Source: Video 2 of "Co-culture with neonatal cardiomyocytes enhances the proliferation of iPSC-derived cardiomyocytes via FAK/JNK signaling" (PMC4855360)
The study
The authors form embryoid bodies (EBs) from mouse iPSCs in hanging drops, keep them in suspension, then plate them on gelatin in differentiation medium from day 5 or 6. EBs are grown alone or below a porous insert carrying neonatal cardiomyocytes or embryonic fibroblasts, and the authors test the role of FAK and JNK signalling in differentiation.

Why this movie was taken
It is part of the basic description of EB differentiation, and shows an attached EB and its outgrowths on day 12; a companion movie shows day 8. It is a single transmitted-light view of living cells, apparently phase contrast, with no fluorescence shown; the iPSC line carries an Oct4-GFP reporter. The paper does not say whether this EB was grown alone or in co-culture. Frame interval, playback speed and scale are not given, there is no clock or scale bar, and many frames are duplicates.

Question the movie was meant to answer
What functional behaviour, if any, do the cells of the EB and its outgrowths show on day 12, and where?

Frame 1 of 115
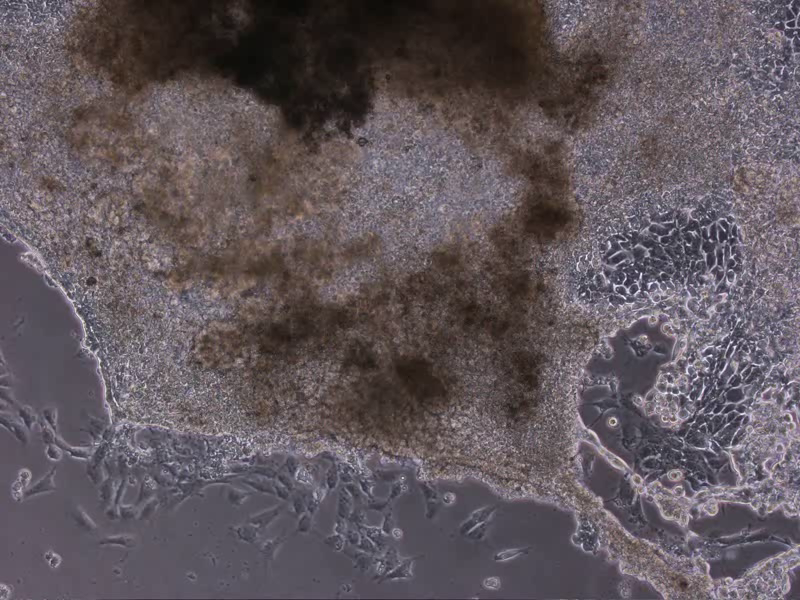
By day 12 this embryoid body has attached to the gelatin and spread from a ball into a thick tissue with several kinds of outgrowth. Its core is still piled so deep that little light passes through it. Around it lies a granular, multilayered sheet with thicker ridges, ending in a sharp, smooth margin that suggests the tissue is held together under tension. Beyond that margin, spindle-shaped and stellate cells have moved out singly onto the gelatin, probably mesenchymal or fibroblast-like. To one side, tightly packed polygonal cells form an epithelium-like patch, next to a sparsely occupied gap that holds a few flattened and rounded cells and is crossed by tissue strands. Shape alone cannot fix these identities, and Oct4-GFP is not shown, so remaining pluripotent cells cannot be located.

In other work, embryoid bodies produce derivatives of all three germ layers, and some mesoderm becomes cardiomyocytes. These depolarise spontaneously, release calcium onto their sarcomeres, and pass the excitation through gap junctions, so a patch shortens rhythmically as one and tugs on passive neighbours.

The movie asks whether any such function has appeared here, and where. A single frame shows a mature, heterogeneous outgrowth but cannot reveal contraction; the test is whether tissue moves repeatedly and returns to its starting position.

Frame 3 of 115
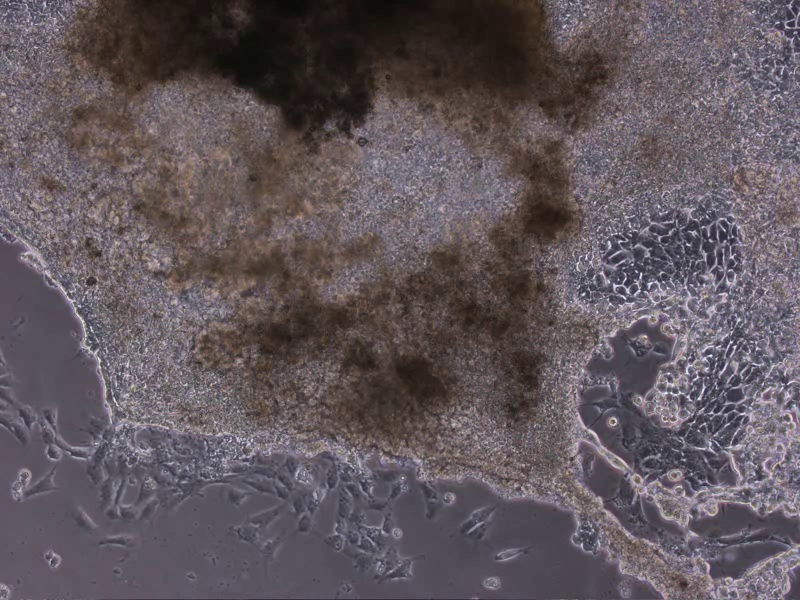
The embryoid body and its outgrowths show no detectable movement over this interval. The thick sheet keeps the same margin, the strands bridging the gap are neither stretched nor slackened, and the epithelium-like cells and the single cells on the gelatin hold their positions.

This does not argue against contractile tissue. In other work, stem-cell-derived cardiomyocytes spend part of each cycle relaxed, while calcium is low and the pacemaking cells drift back toward threshold, so a beating patch would also look still between beats. Because many frames are duplicates and the frame interval is unknown, these frames may cover almost no real time. For now they serve as a resting reference: the strands and the edge of the gap, which would probably be pulled by any shortening in the attached tissue, are good places to look for a displacement that then reverses.

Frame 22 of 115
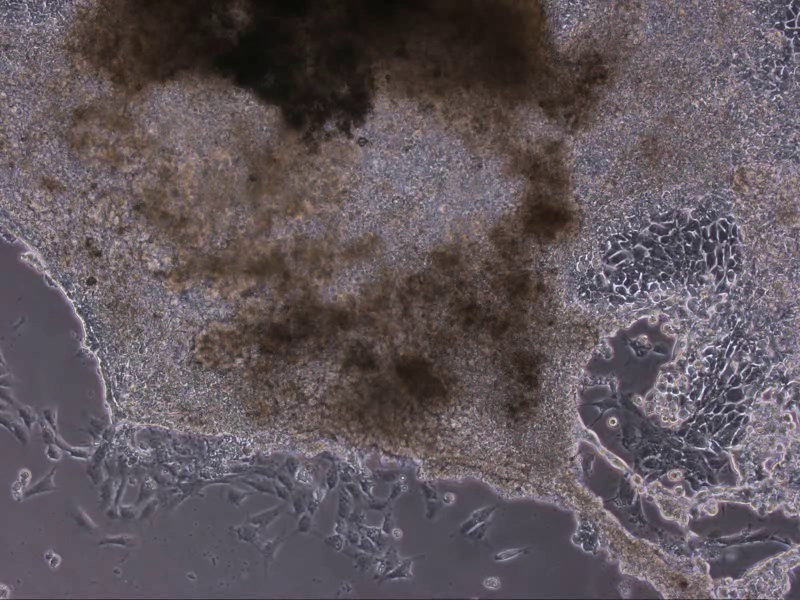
The embryoid body rests through almost all of this stretch, and then the thick ridge near the free margin just begins to shorten in the last frame. Tissue in and around the ridge's dense clumps starts to draw together, by only a small fraction of a cell's width. The margin farther along, the strands across the gap, the epithelium-like patch and the single cells on the gelatin have not moved.

A small, local start within otherwise still tissue is what a group of cardiomyocytes would give if a pacemaking cell among them had just reached threshold, although one frame cannot yet show that this is a beat. The stillness of the migratory-looking cells suggests that little real time has passed, since crawling and spreading usually take minutes to hours. The rest itself lasts about twenty frames, during which any cardiomyocytes would be relaxed, with calcium low. The ridge is now the place to watch: a beat should grow, pull on the tissue around it, and reverse.

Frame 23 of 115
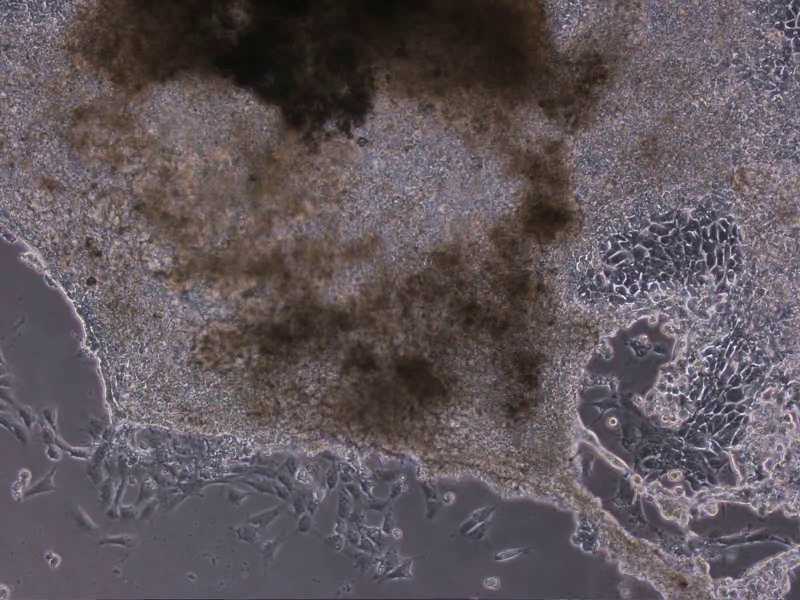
The embryoid body contracts: in a single step the thick ridge near the free margin pulls the tissue around it inward. The sheet on the core side moves toward the ridge while the free margin opposite moves the other way to meet it, so this is true shortening and not a shift of the dish. The core, the epithelium-like patch and the single cells on bare gelatin stay still. The largest displacement is only a fraction of a cell's width, greatest along the smooth free margin between the ridge and the gap.

The pull now reaches passive structures. The near end of the strand across the gap is tugged with the sheet while its far end stays anchored, and the thick cord of tissue continuing from the margin is drawn along, less so with distance. In the preceding frame only the ridge had begun to move, so shortening probably starts there and spreads; either excitation through gap junctions or simple mechanical pull would give that order. Cardiomyocytes are the likely source, since in other work mouse iPSC-derived cardiomyocytes from embryoid bodies beat spontaneously and stop when L-type calcium channels are blocked (PMC7169008). Relaxation and repetition remain to be seen.

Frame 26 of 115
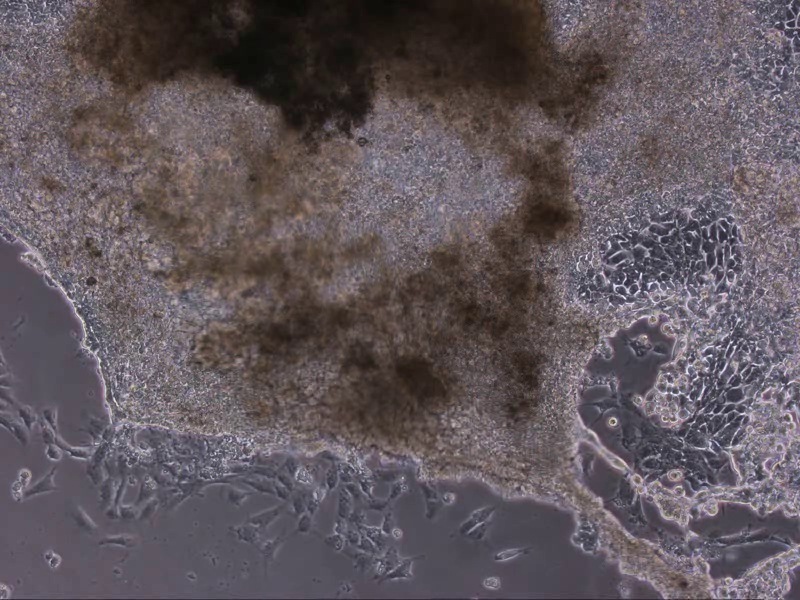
The contractile tissue reaches full shortening and then relaxes, completing one beat. Just after the previous frame the ridge, the free margin and the near end of the gap strand are at their furthest inward, with tissue on opposite sides of the ridge about 2% closer together than at rest. They then recoil over the next two frames, until only about 15% of the displacement remains. The core, the epithelium-like patch and the single cells on gelatin stay still throughout.

The shortening took one to two frames and the return is somewhat slower, the asymmetry expected when calcium is released quickly onto the sarcomeres and then has to be pumped back out of the cytosol; calcium itself is not imaged. Elastic recoil of the stretched neighbours, including the strand anchored across the gap, probably helps pull the tissue back out. The displacement has now reversed at the same place where it arose, so this is a twitch and not a lasting deformation. One twitch is not yet a rhythm: that needs the same pattern again.

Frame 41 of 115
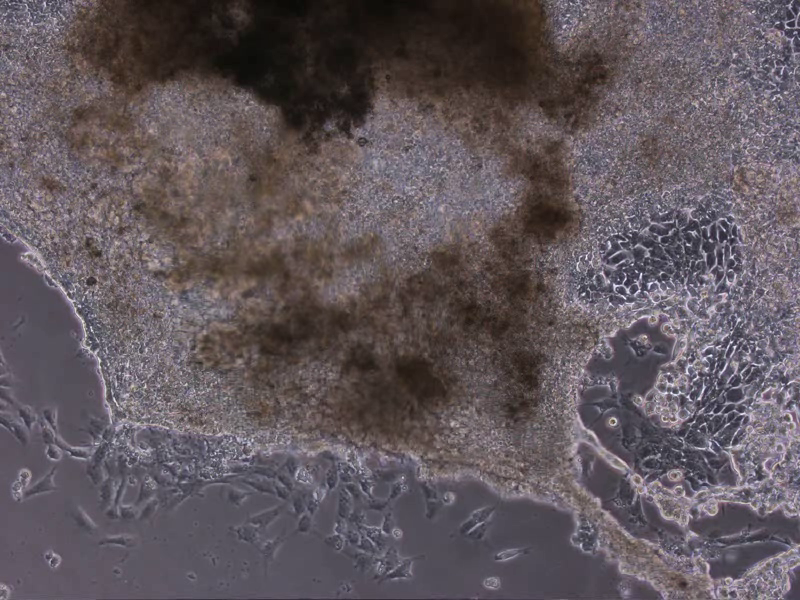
The contractile tissue finishes relaxing, rests, and then beats a second time. The last of the earlier displacement fades slowly and the sheet is back at its resting position for several frames. Then the ridge starts to shorten again and one frame later the whole patch is fully contracted. The tissue converges on the same part of the ridge, by the same small amount, and again carries with it the smooth free margin, the near end of the gap strand and the thick cord beside it.

This peak comes about 18 frames after the first. Repetition with the same pattern and size is what coupled cardiomyocytes driven by a spontaneous pacemaker would produce; a drifting dish or passive settling would not reverse and recur in one patch. Once more the ridge moves before the more distant margin and strand, which supports a starting point inside the ridge. The core, the epithelium-like patch, the far end of the strand and the single cells on gelatin do not move, so the beating domain is sharply limited. With no real frame interval, the rhythm can be counted only in frames.

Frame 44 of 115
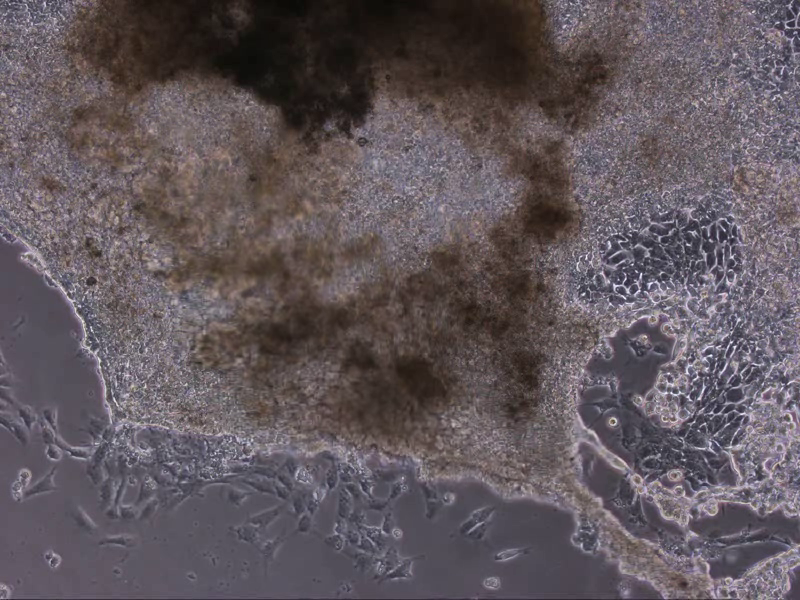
The contractile tissue relaxes from its second beat. It is still almost fully shortened at the start of this stretch, has lost about half of its displacement one frame later, and keeps only about an eighth of it by the end. The ridge's clumps and the free margin move apart again, and the near end of the gap strand swings back with the sheet to which it is attached.

The time course closely matches the first relaxation, so the same mechanism probably ends both twitches: calcium leaves the sarcomeres and stretched neighbours recoil. Distant margin and ridge return almost together, as expected if the patch is coupled electrically, mechanically or both. The core, the epithelium-like patch and the nearby spindle-shaped cells on gelatin remain still, so they neither contract nor are they visibly deformed by the patch. Tissue between them and the beating region, and adhesion to the gelatin, must take up the strain.

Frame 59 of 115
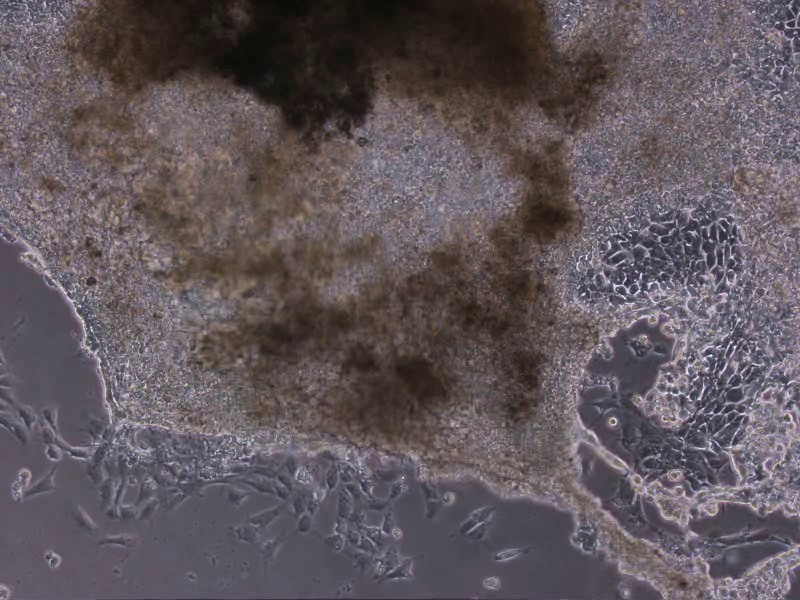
The contractile tissue settles, rests, and then makes a third beat. After the slow end of the previous relaxation the sheet is back at its resting position, and it stays there until the ridge begins to shorten one frame before full contraction. The free margin, the near end of the gap strand and the thick cord beside it are all drawn toward the ridge again, to the same extent as before, while the strand's far end holds.

The peak falls about 18 frames after the second, the same spacing as between the first two, so the rhythm is regular over three beats. Constant size and place suggest that the same cells are recruited each time, as in a coupled cardiomyocyte patch following one pacemaker. The ridge leads for the third time, and the smooth margin farthest from it lags by less than one frame. The core, the epithelium-like patch and the spindle-shaped cells on bare gelatin stay still. The fine grain of the ridge has grown blurred through video compression, but its displacement remains clear at the margin and strand.

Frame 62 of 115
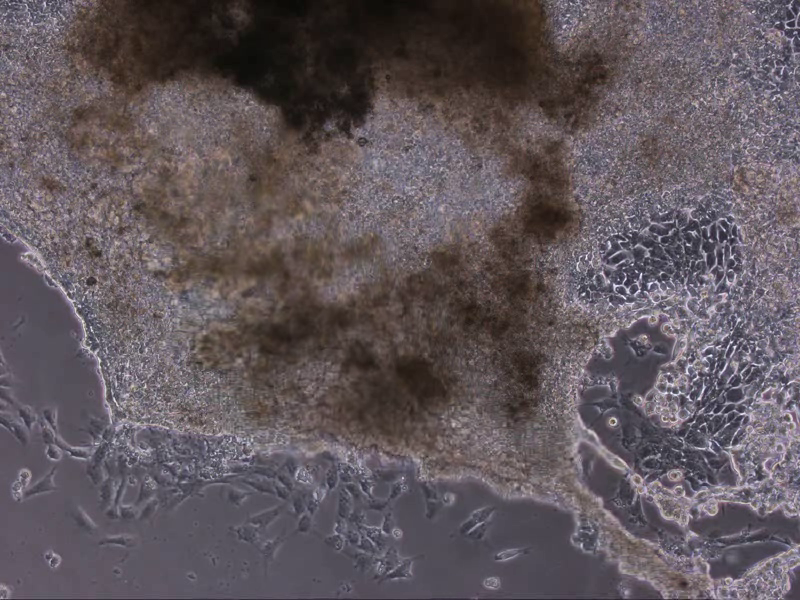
The contractile tissue relaxes from its third beat. It remains close to full shortening at first, drops below half one frame later, and by the end has recovered all but about 15% of its displacement. The free margin and the near end of the gap strand move back out, and the tissue on either side of the ridge separates again.

This is the third relaxation with nearly the same time course, so neither the twitch nor its recovery is visibly weakening over these beats. That steadiness suggests that calcium handling in the patch is stable over this stretch, although the movie reports only movement. The strand moves because the sheet pulls its root, and its far end stays fixed, so it looks like a passive tether and not a second contractile site. The core, the epithelium-like patch and the spindle-shaped cells outside remain still.

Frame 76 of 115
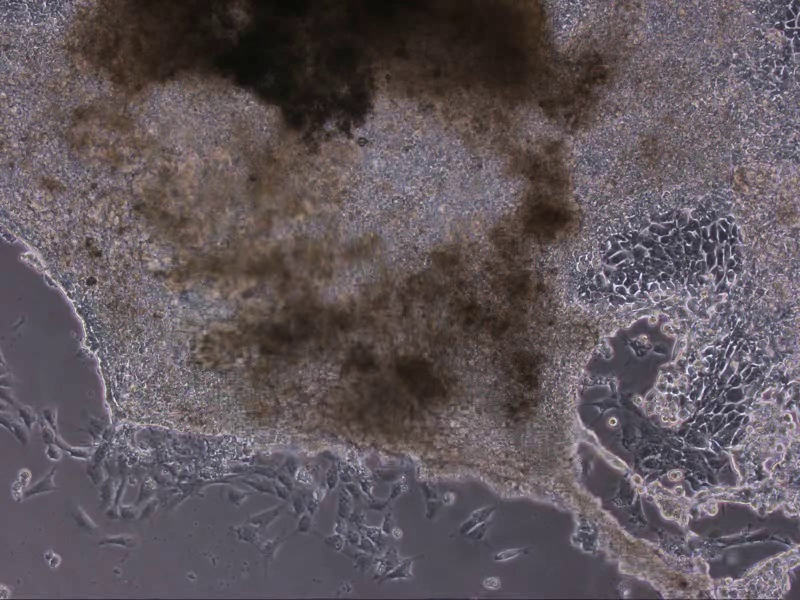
The contractile tissue rests and then makes a fourth beat. The residue of the last twitch fades gradually, the ridge begins to shorten just before the end of the stretch, and in the final frame the patch is again almost fully contracted. The same free margin, strand root and cord of tissue are drawn toward the same part of the ridge, by the same small fraction of a cell's width.

This beat follows the third by about 17 frames, close to the earlier spacing of 18, so the patch is working as a fairly regular spontaneous oscillator. In stem-cell-derived cardiomyocytes that timing is set by how quickly the pacemaking cells drift back to threshold after each action potential; the movie shows only the mechanical result. The ridge leads for the fourth time, which strengthens it as the likely site of initiation. Beyond the patch, the core, the epithelium-like cells and the isolated spindle-shaped cells are unaffected.

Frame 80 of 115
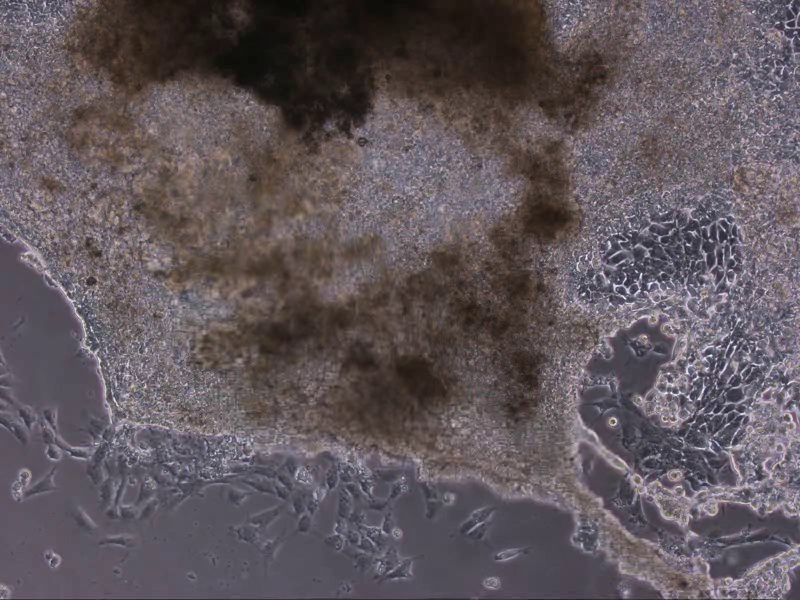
The contractile tissue reaches the peak of its fourth beat and relaxes. The free margin and the near end of the gap strand are at their furthest inward just after the previous frame, then return, with about half of the displacement lost in the next frame and only about a tenth left at the end. The tissue around the ridge's dense clumps spreads apart again as it recovers.

Four twitches have now had the same place, direction, size and faster rise than fall, which fits a coupled group of cardiomyocytes far better than drift or video coding. The patch occupies the ridge, the adjoining sheet and the smooth margin toward the gap. The margin farther from the gap, where spindle-shaped cells crowd onto the gelatin, moves little or not at all, as do those cells. How much of the moving area contracts, and how much is carried passively, cannot be told without a sarcomere or calcium signal.

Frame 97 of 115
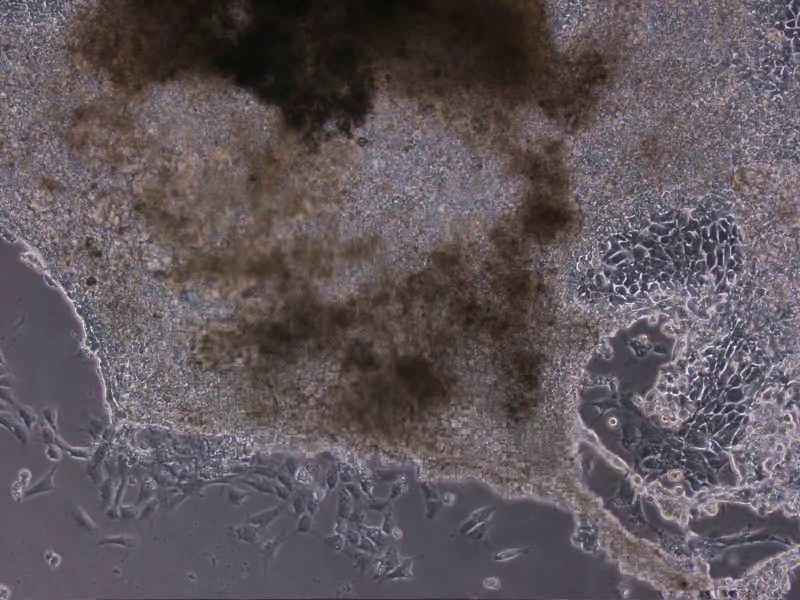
The contractile tissue finishes relaxing and then stays at rest, with no new beat in this stretch. The last traces of the fourth twitch fade slowly, and the ridge, the free margin and the gap strand return to their resting positions. The epithelium-like patch and the spindle-shaped cells outside are also still.

The four beats came 17 to 18 frames apart, so a fifth was due shortly before the end of this stretch; none appears. The pacemaking cells may have taken longer to reach threshold, or their excitation may have failed to spread to the patch. The quiet stretch before the first beat was also longer than one regular interval, so such pauses may belong to this tissue's normal behaviour. Repeated or lost frames could also make the interval look longer than it was, since nothing in the view gives real time. The pause does not undo the evidence for beating.

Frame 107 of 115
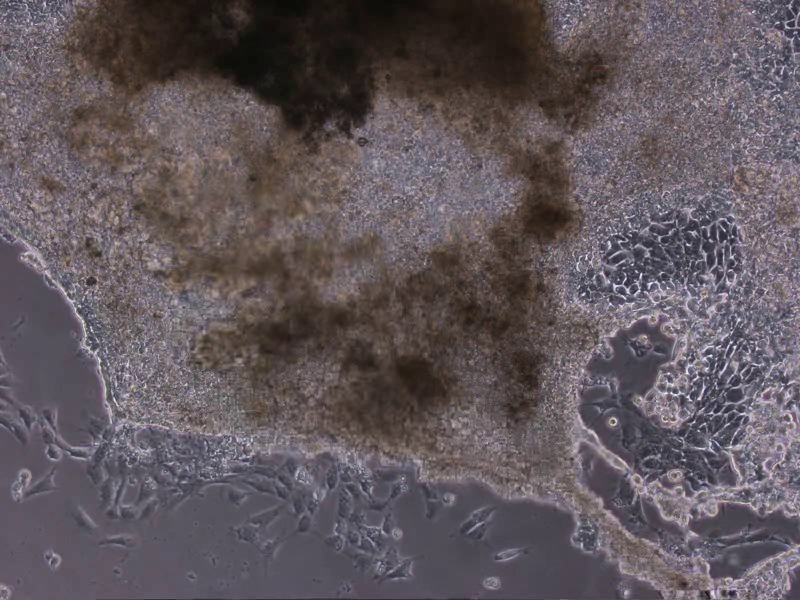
The contractile tissue is still at rest, and the pause continues. The ridge's dense clumps, the free margin, the strands across the gap, the epithelium-like patch and the spindle-shaped cells all hold their positions.

About 30 frames have now passed since the fourth beat peaked, against 17 to 18 between earlier beats. If frames are evenly spaced in real time, the patch has missed a beat or slowed sharply. A pacemaker slow to reach threshold or excitation that fails to leave its site would both look like this, because only movement is seen. Stored frames that repeat or skip would mimic a pause as well. The tissue sits at the same resting position to which it relaxed after each beat, so it is neither held in contraction nor deformed. Whether it can still beat depends on the next twitch.

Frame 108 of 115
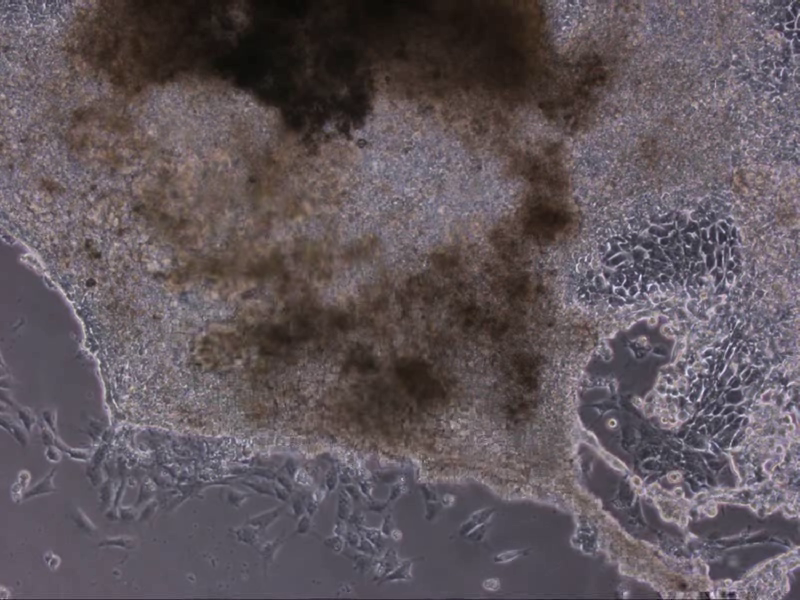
The ridge probably begins to shorten again while the whole view starts to shift. Isolated cells anchored to the gelatin move a little in the same direction as the sheet, which contractile tissue could not achieve, so the dish or stage is moving. Relative to those cells, however, tissue around the ridge is also displaced toward the place where it converged in each earlier beat, to about a third of a full twitch.

That is how the earlier beats began: a small local movement in the ridge, one frame before the rest of the patch followed. If this is a fifth beat, the pause has ended and the pacemaking cells have reached threshold again. A single frame of small displacement, mixed with movement of the whole field, is not enough to be sure. The strands across the gap and the epithelium-like patch follow the general shift and show no extra strain of their own yet.

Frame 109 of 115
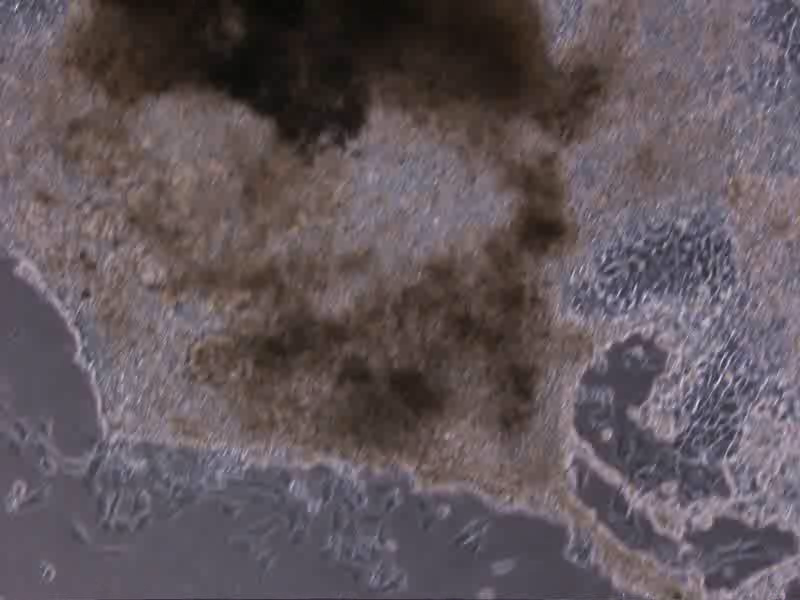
The ridge contracts fully for a fifth time while the dish or stage is moving. The sheet, the strands, the epithelium-like patch and the isolated cells on bare gelatin all shift together and are smeared along that direction, so most of the movement is not biological. Once the motion they share is set aside, tissue around the ridge is drawn inward in the same pattern and by the same amount as in the four earlier beats, with the smooth free margin again moving toward the ridge.

The isolated cells serve as fixed marks on the gelatin, and they do not share this extra inward movement. The pause of just over 30 frames therefore ended in a beat of normal size, so the patch had not lost its ability to contract. The interval is a little less than twice the usual one, which could mean a missed beat followed by an early one, or lost frames. The movement of the dish might have stimulated the tissue mechanically, but the coincidence alone cannot show that.

